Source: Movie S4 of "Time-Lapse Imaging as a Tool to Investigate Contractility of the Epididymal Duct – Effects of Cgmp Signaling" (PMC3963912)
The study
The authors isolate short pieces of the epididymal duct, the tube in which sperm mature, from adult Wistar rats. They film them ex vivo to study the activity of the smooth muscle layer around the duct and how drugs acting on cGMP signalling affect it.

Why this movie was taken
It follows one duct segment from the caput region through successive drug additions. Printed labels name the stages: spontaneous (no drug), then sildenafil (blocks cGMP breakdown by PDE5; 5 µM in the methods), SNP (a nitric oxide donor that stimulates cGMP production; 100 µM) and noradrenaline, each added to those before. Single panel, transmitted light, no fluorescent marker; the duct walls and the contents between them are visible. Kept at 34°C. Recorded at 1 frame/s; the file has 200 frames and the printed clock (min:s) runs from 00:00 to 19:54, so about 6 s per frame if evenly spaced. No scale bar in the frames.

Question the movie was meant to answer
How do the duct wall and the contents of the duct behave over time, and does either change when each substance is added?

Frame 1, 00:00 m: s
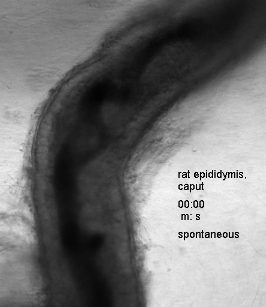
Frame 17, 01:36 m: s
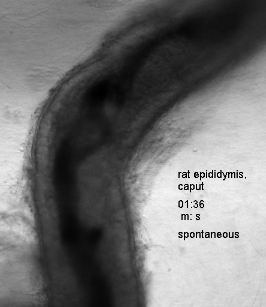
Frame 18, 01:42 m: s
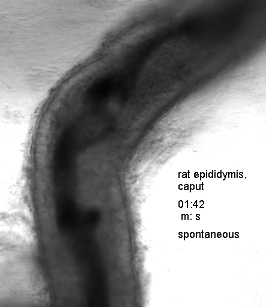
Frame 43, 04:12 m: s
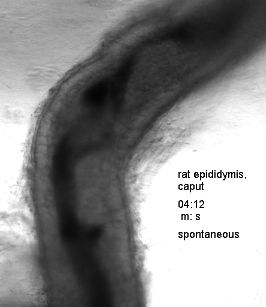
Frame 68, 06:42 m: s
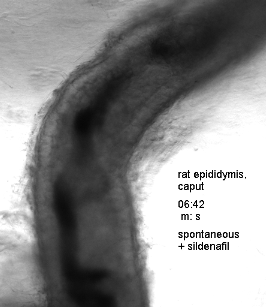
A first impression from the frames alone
The dominant direction of content strokes flips before any drug is added. Seen: the clear early strokes carry contents up from the lower limb or bend (01:30, 01:42, 02:12, 02:48), with local narrowing at the lower end at 02:12. From 03:18-03:54 and at 05:48, narrowing around the bend sends contents down the lower limb, the direction of most later strong strokes. Inference: the leading contraction site, perhaps the pacemaker region, moved spontaneously from below to above the bend. The later downward ratchet may then depend on this site change rather than on sildenafil, which is labelled only at 05:54.

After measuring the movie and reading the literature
Sperm-duct squeezing seems to reverse before drugs
In one piece of rat epididymal duct, the main strokes of the contents turned from up to down the picture about two and a half minutes before the first drug label; a reversed squeezing wave is the likeliest reason, but it rests on four clear beats.

The epididymal duct squeezes rhythmically and moves its contents. Does the main direction of those strokes flip before any drug?

First, what could not be tested. The file keeps one frame per 6 s, while beats come every 11-14 s, so no wave can be followed, and nothing marks where a beat starts. In Movie S3, the measure I use for direction gave mixed signs without a lasting switch.

What is seen, in one segment: up to 03:12, strokes over 5 px in the lower limb are 5 up and 5 down, but the 3 largest are up. From 03:18 until the drug label they are 6 down and 3 up, and the 4 largest are down. So the flip holds for large strokes, not for all.

Stroke counts alone could come from sampling a drifting phase of an unchanged beat. Two observations argue against that. Fig. 6 keeps the denser time base: early beats push contents at the bend up and then down, and the upward part is last seen at about 182 s (read by eye). The interval falls from about 14 to 11.5 s around then, irregularly. And single frames show which side of a constriction is distended. At 01:30 (and by eye 00:48) the duct bulges above the bend; at 03:54 and 05:48 it bulges below. That is four beats before the drug. From 03:54 to the end, 14 of 15 classed bend constrictions are of the downward type, with 4 unclassed. Resting contents creep up, then down.

Against: frame 54 narrows weakly at the lower end yet contents still move up; frame 9 is unclassed by the index; one late beat (192) is upward; and bulging also depends on resistance outside the field.

The most likely account (about 60%) is a reversed wave, because the leading site moved from below the bend to above it. Wave direction is inferred; the site shift, any pacemaker and the cause are untested, and which end is proximal is unknown. The downward direction precedes the sildenafil label (05:54) by about 2.5 min. Whether sildenafil affected later transport is untested.

The source paper, the only paper I opened, reports net transport here, one-way waves in S2 and pendular flow elsewhere; in the passages read it does not mention this change, though Fig. 6 contains it. Changeable wave direction and pacemakers are described for other organs (abstracts). Older epididymal studies were not accessible.

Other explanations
Changed outflow resistance, or a moved plug of contents, without wave reversal (about 20%). For: bulging depends on resistance beyond the field, S3 shows mixed bulge sides, and contents rearrange. Against: rhythm and stroke order change at the same time.

Aliasing (about 15%). For: one frame per 6 s against beats of 11-14 s samples about one phase per beat; early strokes are 5 up, 5 down. Against: Fig. 6 at denser time base changes shape at the same time; bulge side is read within single frames.

Beat-to-beat alternation of direction, mistaken for a switch because few beats are caught (about 4%). For: S3 mixed. Against: 14 of 15 later classed beats agree.

Drug or handling (about 1%): sildenafil is labelled 05:54; Fig. 6 agrees. Unlabelled handling cannot be excluded. Illumination artefact: negligible; the jump precedes the flip by about 90 s.

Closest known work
PMC3963912, the source paper, is the only paper opened and the nearest known. Same: spontaneous waves, contents pushed both ways, net transport in this movie. What is left as new: the drug-free change of stroke direction, beat shape and rhythm at about 3 min in S4, read as a wave reversal. It cites Jaakkola et al. for slow and fast flow with reflux or net translocation; I did not see those papers, and they could hold the same result.
Not opened, abstracts only: PMC12148206 (lymphatics; models predict pressure favours retrograde and nitric oxide antegrade waves; other organ); PMC7600536 (lymphatics; dominant pacemaker; other organ); PMC10844222 (anal sphincter; multiple pacemakers); PMC3765674 (meeting abstract on cGMP and epididymal video microscopy).
Searches in checks found no epididymal report of spontaneous wave reversal.

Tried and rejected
S1/S2 lag analysis: correlations too poor. First placement of the Fig. 6 section was off by about 60 px because the movie is cropped; redone. Displacements in the top window (s=60) are unreliable (jumps of about -24 px at 7 and 9) and unused. The index leaves frame 9 unclassed. My first draft miscounted later downward constrictions as 12 of 13; a check gives 14 of 15 classed, 4 unclassed. Pure aliasing was my first expectation and is not fully excluded.

